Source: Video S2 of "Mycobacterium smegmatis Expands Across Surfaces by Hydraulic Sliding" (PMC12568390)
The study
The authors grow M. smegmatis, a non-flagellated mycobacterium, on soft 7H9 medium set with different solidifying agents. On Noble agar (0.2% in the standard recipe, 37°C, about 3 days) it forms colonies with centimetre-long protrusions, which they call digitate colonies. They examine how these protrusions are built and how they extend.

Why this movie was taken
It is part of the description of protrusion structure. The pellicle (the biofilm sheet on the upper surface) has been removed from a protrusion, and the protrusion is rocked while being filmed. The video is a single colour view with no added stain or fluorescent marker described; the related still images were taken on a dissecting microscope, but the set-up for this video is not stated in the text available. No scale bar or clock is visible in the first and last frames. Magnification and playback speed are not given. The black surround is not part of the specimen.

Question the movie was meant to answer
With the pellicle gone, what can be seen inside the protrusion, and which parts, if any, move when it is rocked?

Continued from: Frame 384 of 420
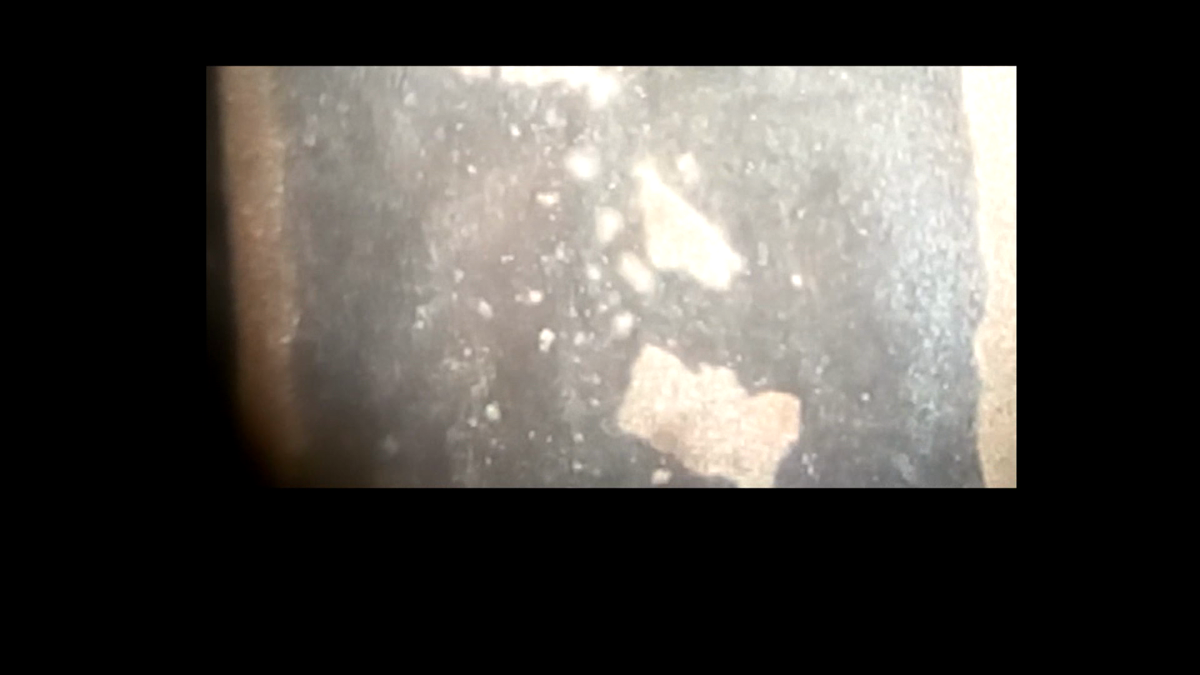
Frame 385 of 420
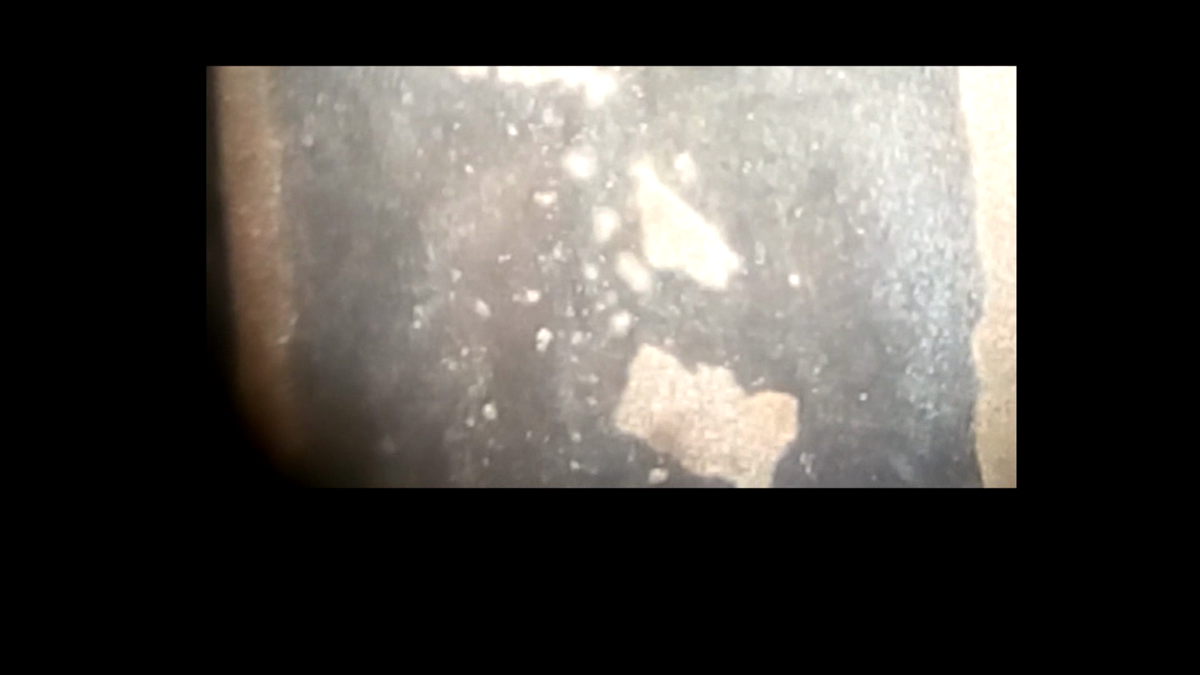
The opened protrusion makes only a slight sideways shift as one body in this single-frame step, with no clump separating from its neighbours. Both torn flakes, the rounded clumps, the lone clump beyond the triangular flake's tip and the small speck on the open floor all move together by almost the same tiny distance. Both walls follow the same way; the wall nearer that speck may move a little less, but a depth difference or blur could account for that.

The grainy zone lining that wall keeps its overall pattern, and its grains change no more than single-frame flicker would produce. It is therefore probably a thin layer of attached cells or textured agar, though one frame is too brief to exclude slow-moving suspended clumps there. The case for a loose fine fraction still rests on the earlier drift, especially by frame 313.

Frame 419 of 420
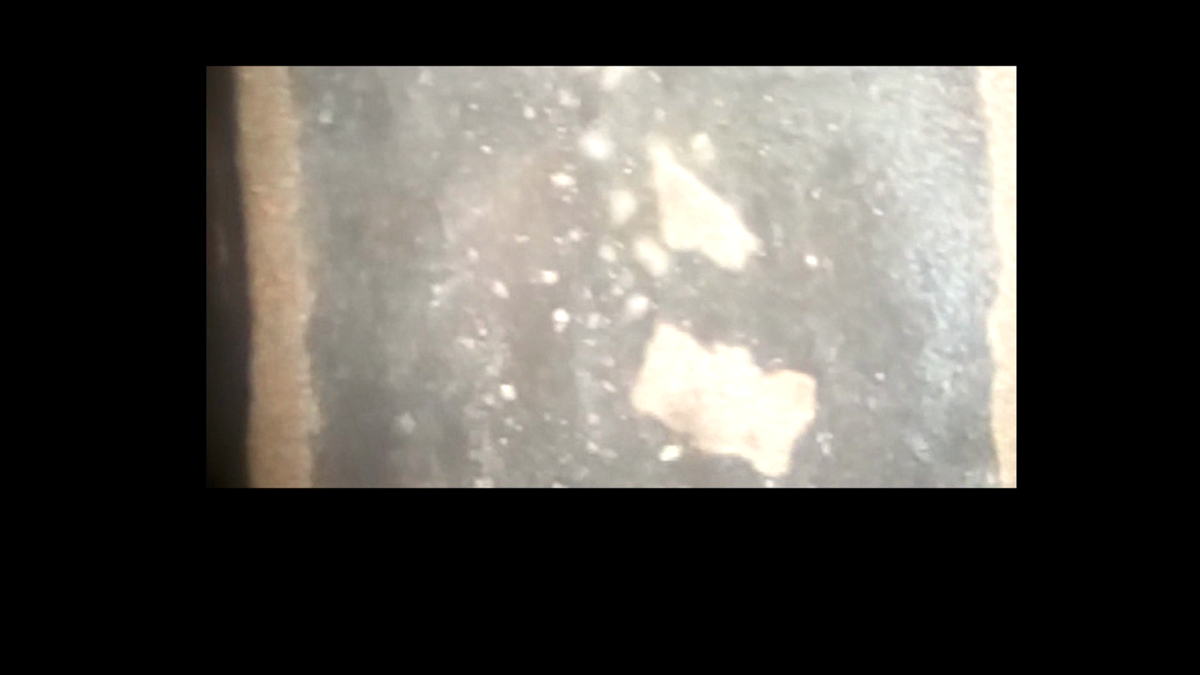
The contents of the opened protrusion end the movie at rest: no clump visibly drifts against its neighbours, although the view is clear enough to follow most of them. The torn flakes, the rounded clumps, the lone clump beyond the triangular flake's tip and many small specks on the open floor keep their spacing through a slow shared shift, mostly late in the interval. The specks that streamed after the last swing have therefore stopped without a further push, as cells carried passively by fluid should; active movement would not be expected to end with the rocking.

The wall on the open-floor side, its outer edge now lit, is a narrow, continuous band with a slightly ragged inner margin, as cohesive packed cells would form. Overall, the movie supports firm walls around a stationary floor, crossed by a suspension that moves back and forth when rocked. It does not show a net forward flow that lengthens the protrusion.

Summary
This *M. smegmatis* protrusion is built as a trough: two dense walls, probably packed, cohesive cells, flank a thinner, speckled floor once roofed by pellicle. Torn flakes remain between the walls, and around frame 286 a torn sheet, probably pellicle, still joins a wall beyond the triangular flake. Fine specks and small clumps, probably cells in suspension, flow lengthwise over the floor. They run toward the triangular flake by frame 54, reverse around frame 60, run back by frame 99, then stream toward the inward lobe's end through frame 170 and again from about 297. Single clumps cross between the flakes by frames 132 and 307. Walls, flakes, floor grain and most bright clumps stay fixed meanwhile. The flow slows after each swing and has stopped by about frame 384. The interior is unreadable around frames 172–199 (lost light, then glare), and swings blur everything. In other work, non-flagellated mycobacteria spread by sliding as dividing cells push outward over a surface of lowered friction (PMC9445300); here neither protrusion growth nor net forward flow is visible.

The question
The movie answers it. With the pellicle gone, the inside shows continuous walls (frames 210, 314, 419), a stationary floor that is probably a bottom layer of cells, torn flakes, and a suspension above the floor. The suspension moves: its specks travel along the protrusion at up to about one percent of the trough's width per frame near the midline, and not detectably beside the walls (frames 128–168). Its direction changes between swings, and it slows when the view is steady (frames 314–384). Walls, flakes, floor texture and many clumps keep their relative places, although a few rounded clumps beside the flakes were replaced between frames 54 and 124. The long streaks in frames 123 and 313 are shared motion. No liquid surface was resolved.

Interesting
First, suspended cells move freely over a floor that stays still. The bottom layer may be attached cells on which fluid slides, so in an intact protrusion pressure from behind could drive the fluid toward the tip. I'm confident of the two layers' different motion; that the floor is cells rather than agar texture is only probable, and flow toward the tip is a guess. Tracking fluorescent cells and tracer beads at several depths, in intact and opened protrusions, would test it.

Second, the walls stay upright without visible slumping after the roof is removed, and the flow fades toward them (frames 128–168, 419). They may be matrix-bound biofilm that contains the fluid like channel banks. The shape and flow are clear; the mechanics are a guess. Matrix staining, cross-sections and micro-indentation, with glycopeptidolipid or matrix mutants, would test it.

Third, some travelling clumps halt beside fixed ones (frames 66, 99), and fine specks gather along a flake's edge (frames 338–358). Waxy envelopes could make moving cells stick and build larger aggregates, or the flow may simply have slackened there. My confidence is low. Comparing capture of clumps at controlled flow speeds, with and without a mild detergent, would distinguish these.

